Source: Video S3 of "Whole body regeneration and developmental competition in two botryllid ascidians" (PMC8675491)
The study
The authors work with colonial ascidians, in which individual bodies (zooids) and their developing buds share one blood vessel network embedded in a transparent cellulose-based tunic. They surgically remove bodies from colonies and follow the remaining tissue over days, comparing Botryllus schlosseri with Botrylloides diegensis.

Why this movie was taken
It follows the isolated vasculature of B. schlosseri (species taken from the text citing the movie) after all zooids, primary buds and secondary buds were cut out. It is a single view through a stereomicroscope, apparently darkfield, of living tissue on a dark background; no fluorescent marker is mentioned, and the yellow-brown colour is not a label. Vessels end in closed, oval sacs called ampullae, found throughout the tunic and concentrated at the colony periphery. The printed clock, read as hours:minutes, runs from 00:00 to about 117:45 (about 5 days). The methods give one image every 5 min, at 19 °C in circulating filtered seawater. No scale bar is visible in the two frames seen.

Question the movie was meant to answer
What do the remaining vessels and ampullae do over the days after surgery, if anything, and when?

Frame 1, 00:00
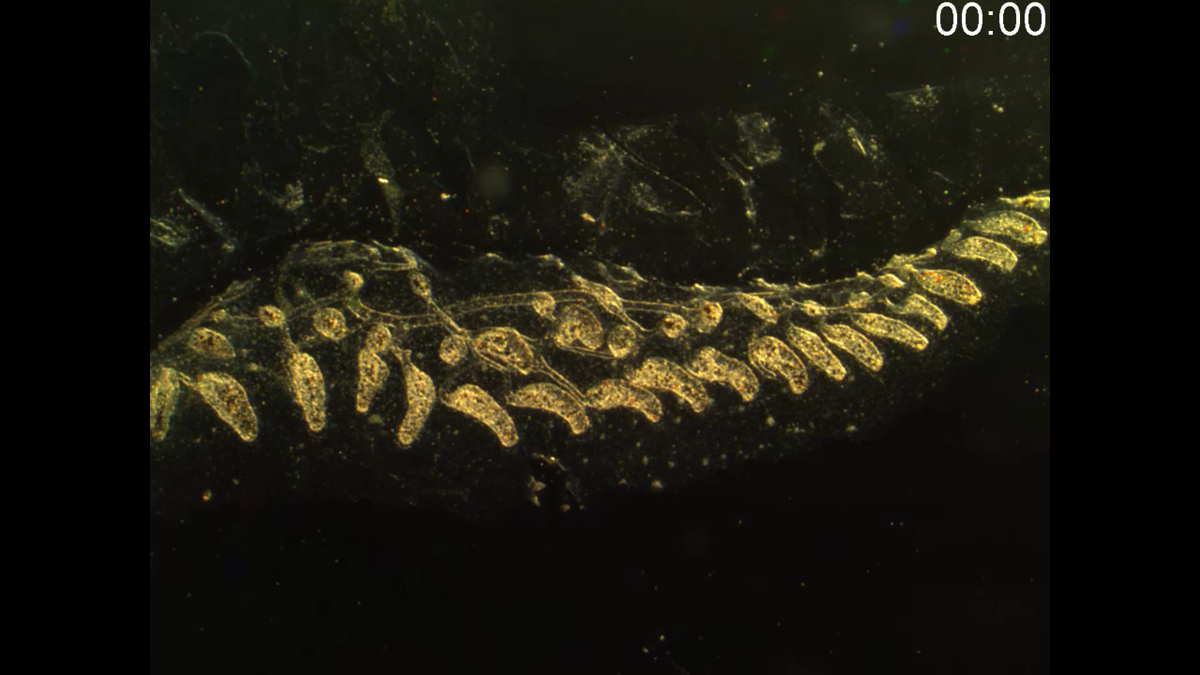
This is the blood system of a *Botryllus* colony left without its bodies. Normally, zooids and buds plug into a shared network of tubes, each walled by a single epithelial layer derived from epidermis, with the lumen facing the cells' basal side. Zooid hearts drive the blood and periodically reverse its flow. The ampullae, blind contractile ends of the vessels, help move blood, store hemocytes, and contribute to tunic adhesion and colony spreading. With every heart and bud removed, the experiment asks whether the vessels can sustain themselves, and whether they remodel, regress or start a new body, as other botryllids can from vessels alone.

At the start the remnant looks structurally intact. Plump, elongated ampullae line the colony margin with their blind tips toward the tunic edge, densely filled with granular, light-scattering material that is probably mostly hemocytes. Behind them, slender vessels, seen as paired wall outlines, run along the margin and link to rounder ampullae, some perhaps viewed end-on. On the inner side, sparse shreds and faint outlines probably mark the area emptied by surgery. The filled ampullae suggest that blood was retained and cut vessels have closed, but one still frame cannot show flow or contraction.

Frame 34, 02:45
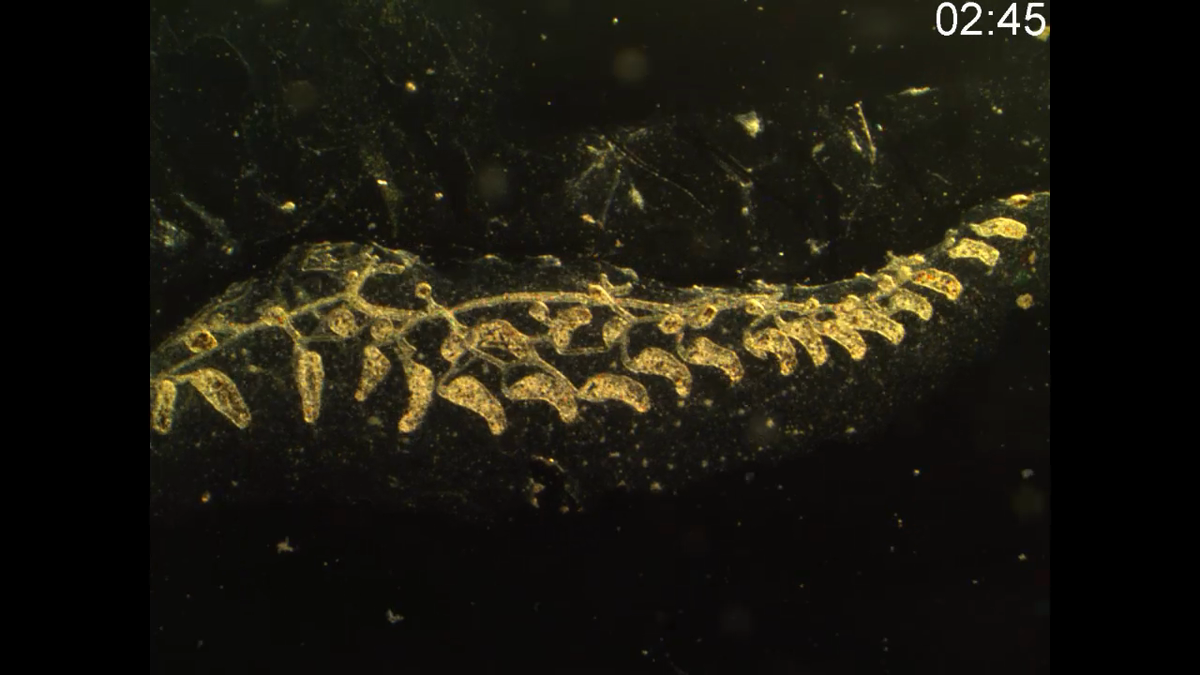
The isolated vasculature is already contracting and redistributing its blood, without any zooid heart. The ampullae shorten and draw back from the tunic margin while tunic landmarks stay put, so the vessels are moving through the matrix. Retraction is gradual and uneven: ampullae on the more tapered flank crowd against the marginal vessel, while those at the opposite end keep more of their length and position.

Meanwhile the connecting vessels, thin outlines at first, become broader and denser from about one hour onward, and stalks linking them to the ampullae stand out. Probably the epithelial walls squeeze plasma and hemocytes from ampullae into the tubes; in intact colonies the vessels contract rhythmically by themselves, probably through microfilaments (PMC9720745). The vessels may also be thickening as they shorten; five-minute sampling cannot resolve flow or pulsing.

In the emptied area, at least two thin sheets condense into compact clumps, so some shreds are probably living leftovers of the cut bodies rather than inert debris. They matter: in other dissected *B. schlosseri*, small leftover fragments moved to the vessels and started new bodies (PMC8882763). No bud is evident.

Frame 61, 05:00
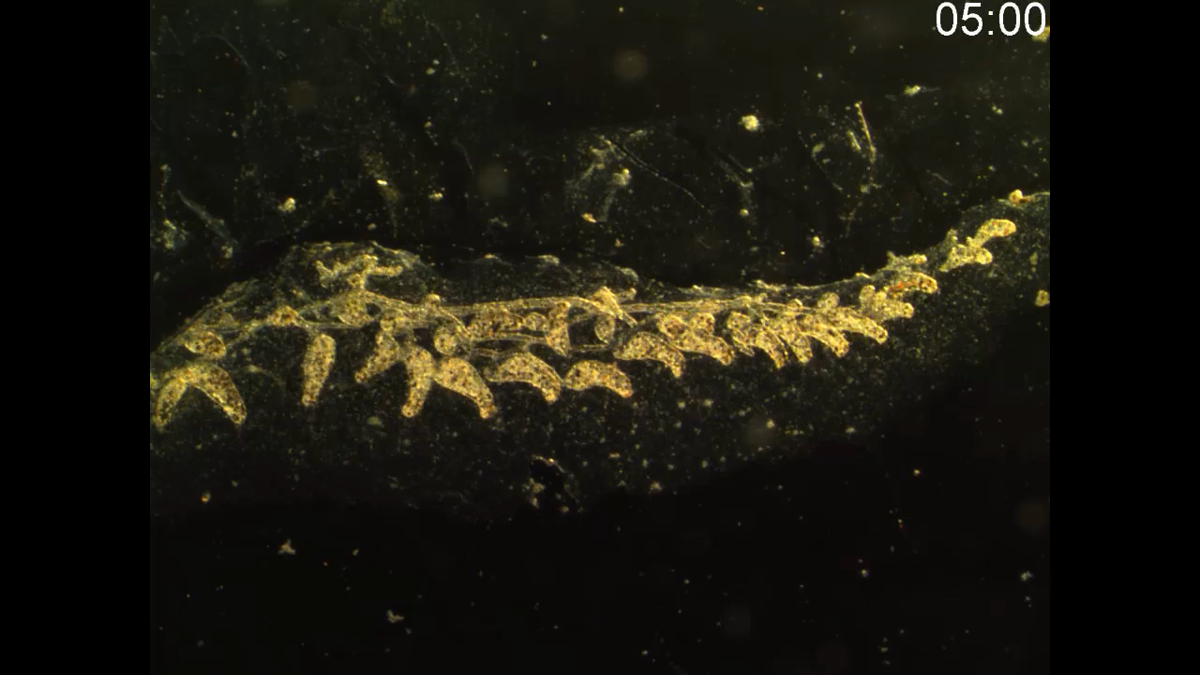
The vessel network is now contracting on itself, and most of the shortening is in the tubes between ampullae rather than in the ampullae. The main vessel, gently arched at first, pulls almost straight, as a tube under tension would. Connecting stalks shorten, so the bases of neighbouring ampullae converge, some pairs meeting in a V, while inner ampullae gather into a packed row beside the vessel. The change is steady, with no sudden collapse. The ampullae are drawn inward through a tunic whose landmarks hold still, so the vessels are probably sliding through or locally deforming the matrix.

The ampullae stay plump and granular while the straightened central vessel looks thinner and paler, which weakens my earlier idea of sustained emptying into the tubes; hemocytes are probably now being packed into the ampullae as the tubes narrow. This could be an early phase of regression or a reorganization. Nothing resembles a bud, and remnants in the emptied area keep condensing.

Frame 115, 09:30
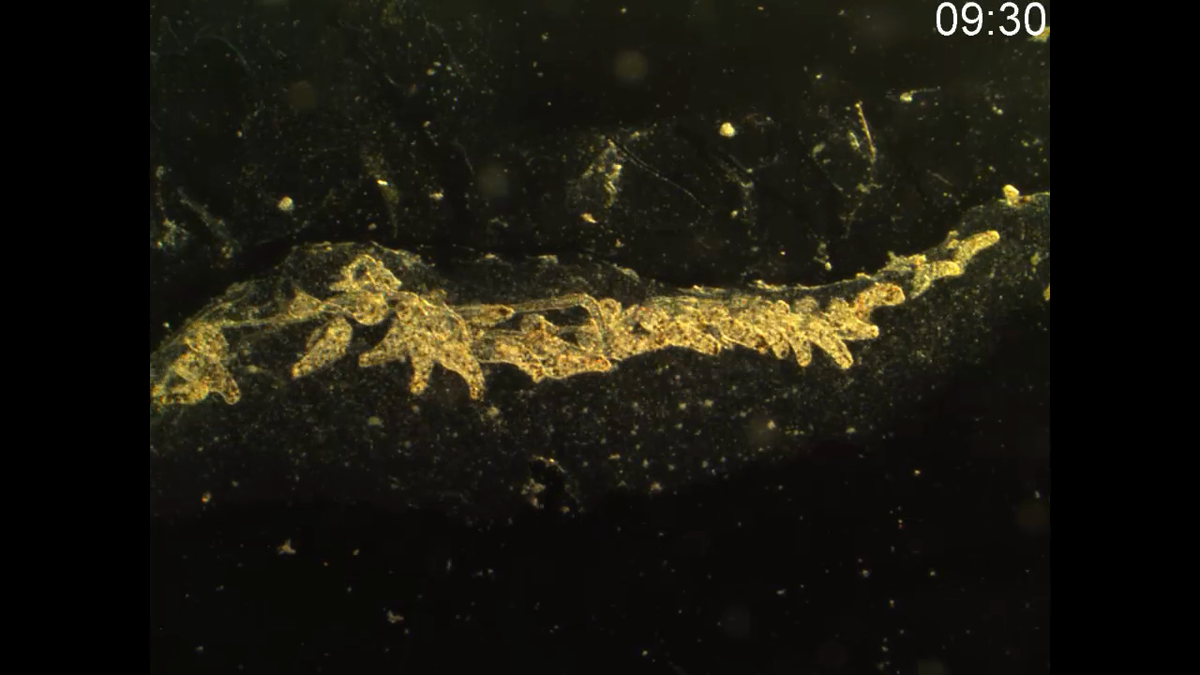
The vessel network is now consolidating: individual ampullae crowd into compact, multi-lobed masses. Where several stalks converged, their bases become a broad, granular "palm" with blunt ampullar tips still projecting. This takes shape by about 07:15; two neighbouring marginal ampullae then come together end to end around 08:00 to 08:45. Toward the tapered flank, the ampullae form a nearly continuous band.

The stalks are probably widening and being absorbed into the ampullae as the epithelium keeps contracting, giving the hemocytes a shorter, broader reservoir. Overlapping walls could look the same from above, so true fusion of lumens is unproven.

Shortening now involves the ampullae as well as the tubes. The main vessel persists as a slender bridge between clusters, but bends sharply at a junction, suggesting uneven pull. A side branch on the cut side folds into a small loop. The retained granular contents and distinct walls favour remodelling over breakdown so far, with no recognizable bud.

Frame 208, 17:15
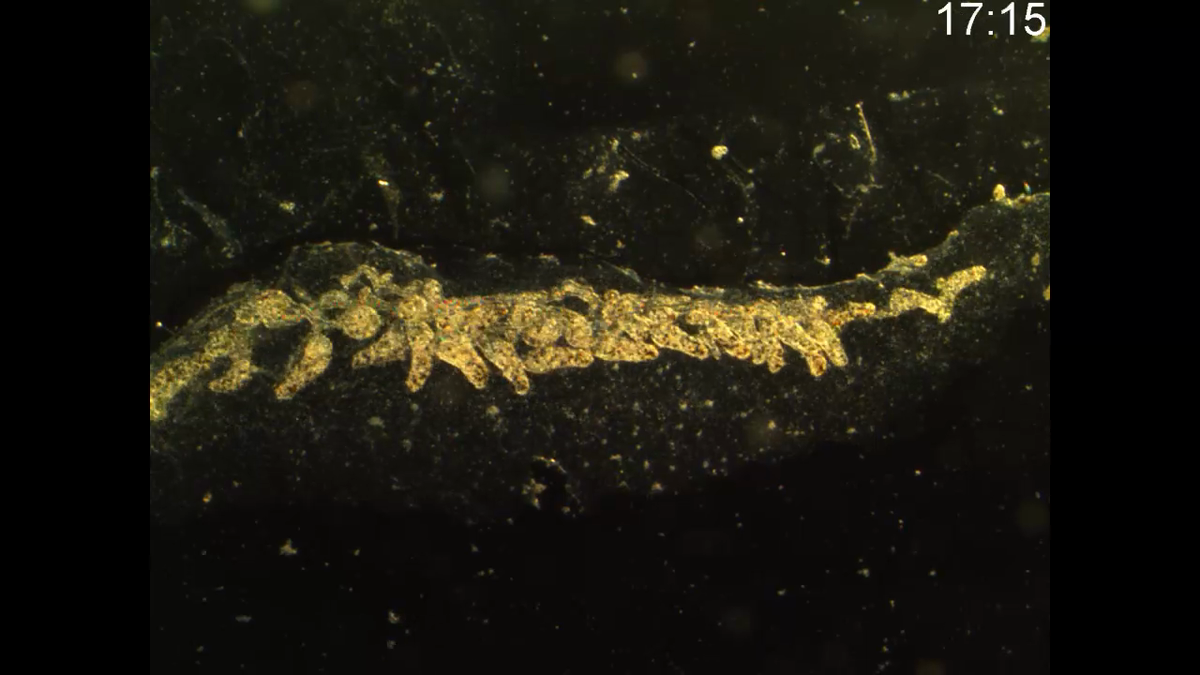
The vessel system first packs tighter, then partly loosens, so its contraction is not a one-way collapse. Until about 14:30 the central ampullae close the space between themselves and the main vessel, narrowing it to a slit under the slender bridge; loosening shows from about 16:15. By 17:15 separate ampullar outlines are clear again, and several blunt tips project into the tunic, some farther toward the margin than at 09:30. This weakens the idea of permanent fusion: much of the "palm" was probably crowding and overlap.

Ampullar epithelium is probably relaxing and refilling with blood in places while contracting in others, although wall crawling could also extend the tips. On the tapered flank, a bent vessel piece draws away from the remnants along the cut edge, and a narrowing ampulla reaches toward it; whether their lumens connect is unclear.

In the emptied area, the most compact leftover clump shifts slightly toward the vessels until about 14:00, then stalls well short of them. Rounded profiles among the ampullae are most simply ampullae seen end-on; none shows bud organization. Retained walls and dense contents still favour living, remodelling tissue.

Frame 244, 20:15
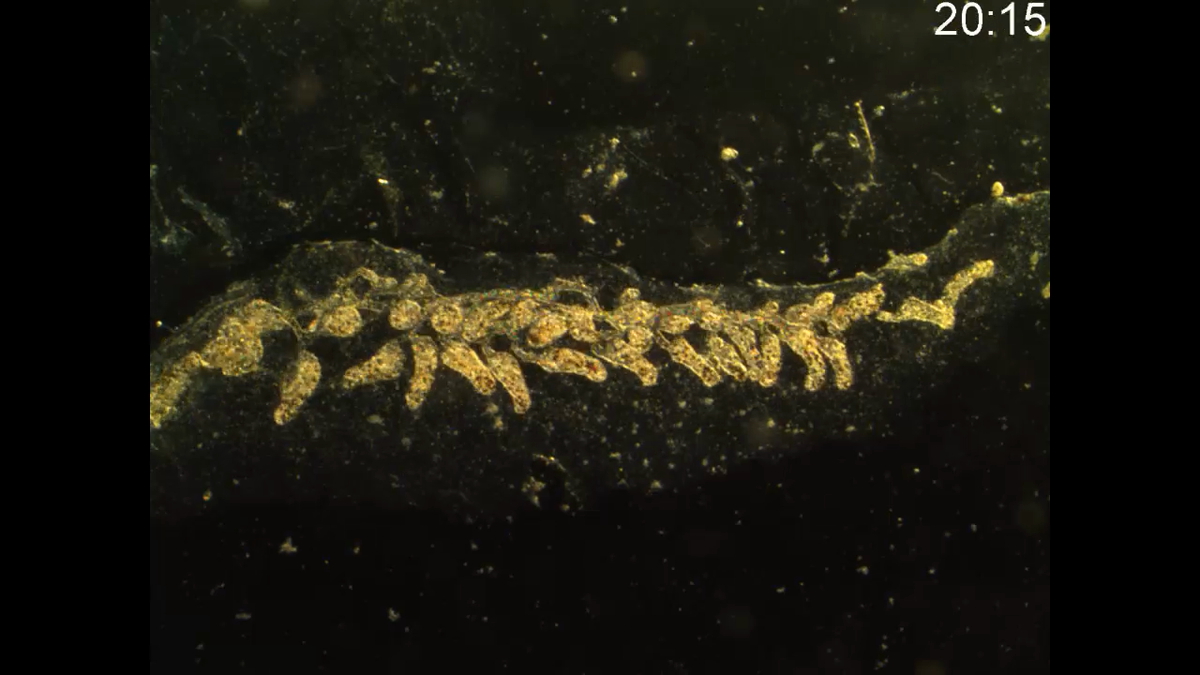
The ampullae are now extending again, so the network is undoing much of its earlier crowding. Over these three hours most of them separate and push their blunt tips gradually toward the tunic margin while tunic landmarks hold still. Dark gaps open between neighbours in the central mass, and narrow necks reappear along the vessel side. This strengthens the case that the "palm" was mainly crowding rather than permanent fusion.

Many ampullae look longer and slimmer rather than simply swollen. The epithelium is probably relaxing circumferential or neck tension unevenly, with blood pressure, active wall crawling or both driving the tips outward. Control looks local: at the end opposite the tapered flank, one projecting ampulla withdraws into a rounded mass while its neighbour lengthens.

Near the tapered flank, the reaching ampulla thickens and swings toward the cut edge, leaving a visible gap beside the bent vessel piece, so no stable reconnection is evident. Intact walls and coordinated shape change argue against ongoing breakdown; no bud is recognizable.

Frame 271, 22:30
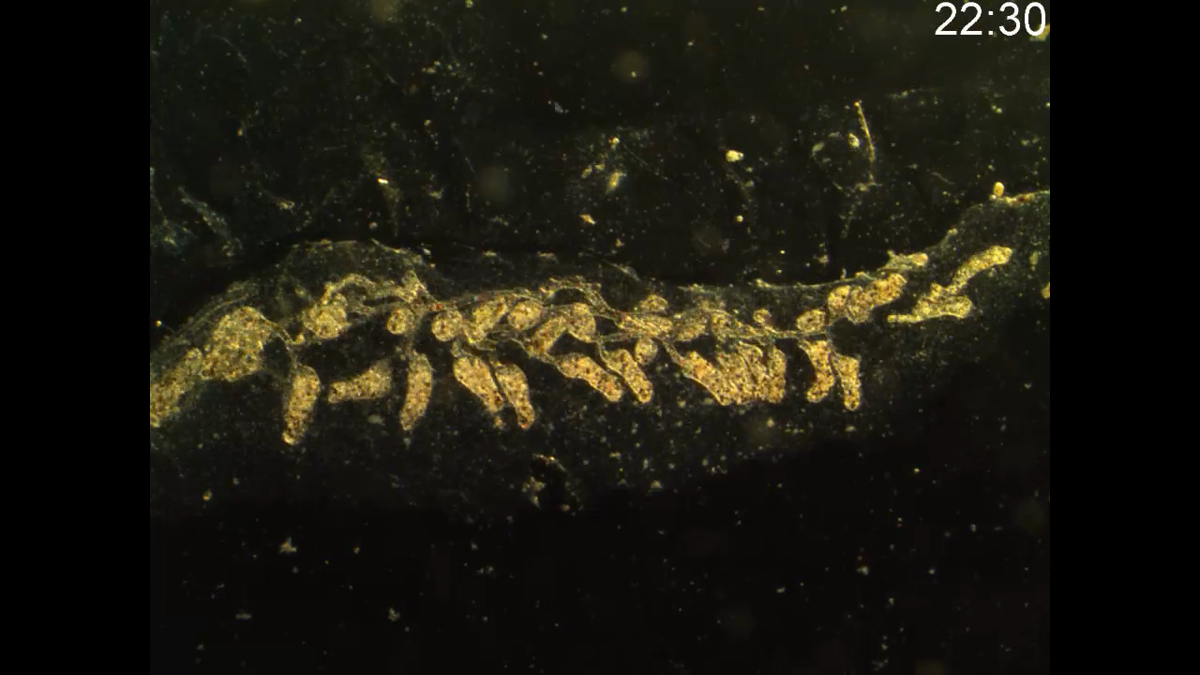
The network is re-forming a clear division between storage sacs and narrow connecting tubes. Ampullar tips advance only modestly toward the tunic margin, but their bases draw away from the main vessel and taper into thin, pale necks, especially from about 21:15. Much of the separation therefore comes from the necks narrowing and lengthening. Their epithelium probably tightens around the lumen, or is stretched as the ampullae move outward, leaving the hemocytes packed in the sacs. The main vessel reappears as a slender tube between clusters, so it had been hidden rather than lost.

Control remains local: one group of central ampullae packs tighter, while the pair next to it, toward the tapered flank, opens up. The ampulla along the cut edge elongates toward that flank, while the bent vessel piece moves farther outward and its inner arm thickens, so they have not stably joined. The piece's continued movement suggests that its own wall is still active. No bud is recognizable.

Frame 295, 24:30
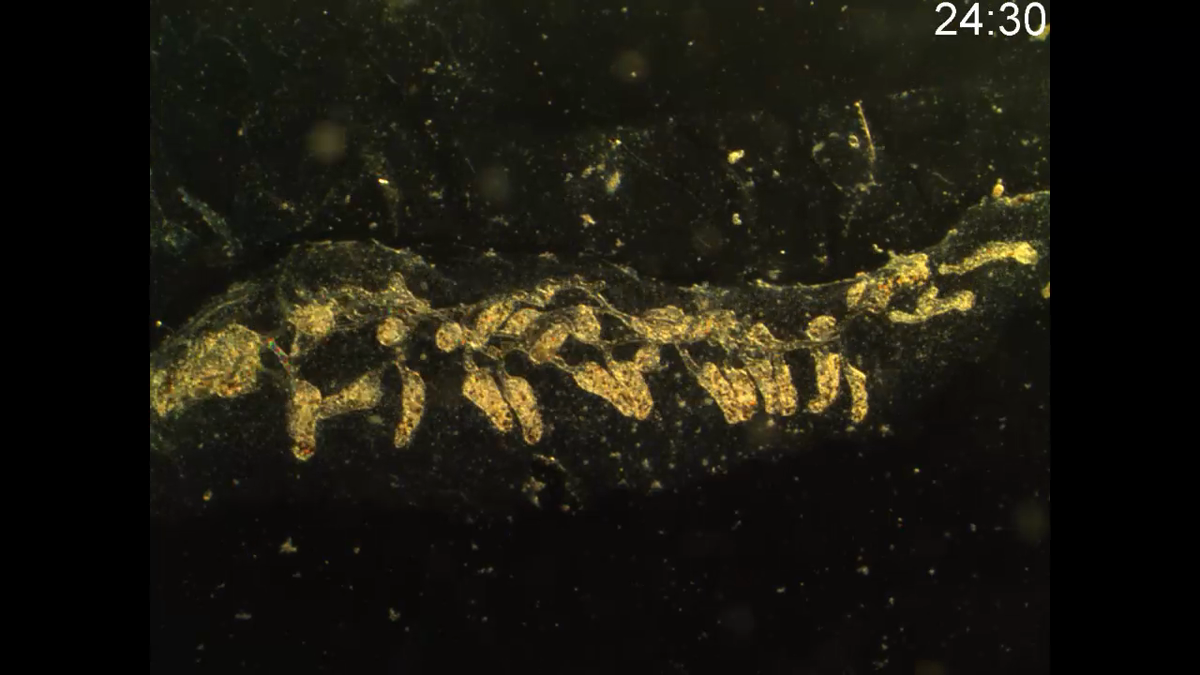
The ampullae keep migrating toward the tunic margin as a group, while their necks stay narrow or lengthen. Most marginal tips advance by a small, similar distance against still tunic landmarks, without obvious swelling, which fits active extension by the ampullar epithelium better than passive filling, although blood pressure could still contribute.

Neighbours continue to sort themselves locally. The tight group toward the tapered flank opens into separate fingers, while the central pair beside it closes into a V. Near the opposite end, an oblique ampulla meets the side of its neighbour; the contact persists, but fusion of lumens cannot be judged.

On the tapered flank, the two arms of the bent vessel piece come apart early in the interval. The outer arm then stretches along the cut edge, its thin inner end approaching the ampulla there, which has shortened and thickened, reversing its recent elongation. This could be detachment of one arm or simply opening of an overlap; reconnection remains unproven. No bud is recognizable.

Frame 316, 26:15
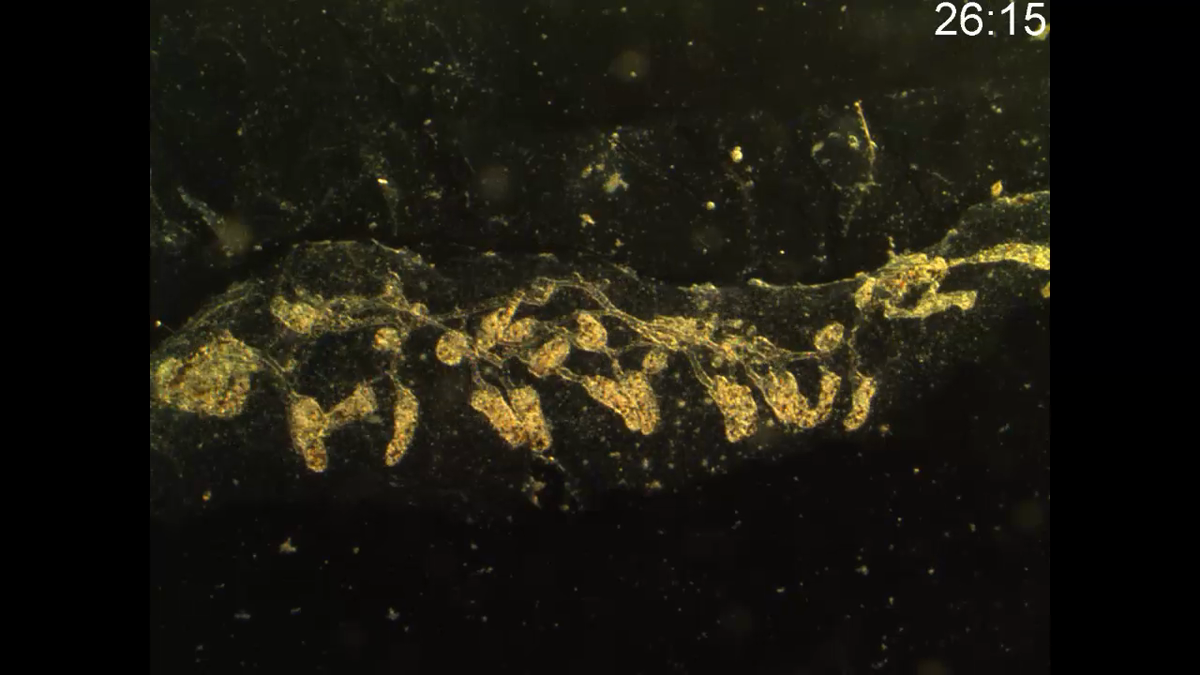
The vascular network is still opening out, and this now includes the inner ampullae. Marginal tips pass the line they held just after surgery, so this is more than elastic return to a resting shape. Their necks lengthen into clear double-walled stalks and the main vessel arches back into view. Behind them, crowded inner ampullae part into separate rounded sacs, one small sac clearing its larger neighbour's shoulder by about 25:15. The tubes are probably being drawn out as the sacs move, with their epithelium still holding a lumen.

Neighbouring ampullae still pair and part. Toward the tapered flank, one swings into its neighbour by about 25:15 and their ends stay together in a U, while the central pair closes its gap. The earlier loosening argues for contact rather than fusion.

At the cut edge, the ampulla spreads into an open, looped outline that meets the inner arm of the bent piece early in the interval, with the thin end of the outer arm reaching it too. This lasting contact makes reconnection more plausible, though overlap remains possible and blood passage is unseen. A thin strand also runs from this group back toward the small ampullae of the flank. No bud is recognizable.

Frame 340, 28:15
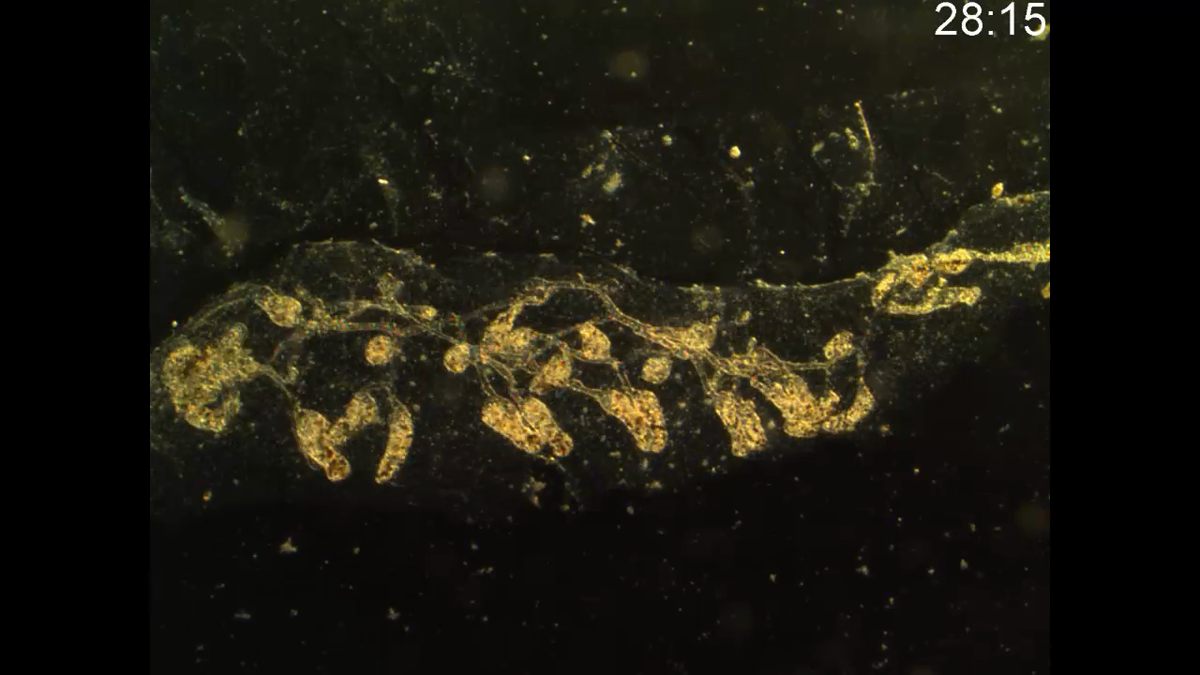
The vessels keep sorting into slender tubes and packed sacs, now most clearly along the inner side. The dense swelling on the main vessel condenses into a compact, rounded sac, and a similar granular stretch at the end opposite the tapered flank does the same, leaving thin double-walled tubes beside them. Local wall contraction is probably squeezing hemocytes out of the tubes into distensible sacs, though ampullae emerging from overlap would look similar.

Marginal tips still creep outward. Neighbouring ampullae nevertheless close up: the central pair forms one broad mass by about 27:15, and toward the tapered flank the last ampulla joins the U at its tip. Earlier separations still favour contact over fusion. At the opposite end, the large mass opens into lobes.

At the cut edge, the outer arm narrows while a plump sac appears where it meets the looped ampulla. Blood transfer through a reconnected lumen would fit, but so would contraction beside an overlap. No bud is recognizable; rounded sacs alone are not evidence of one.

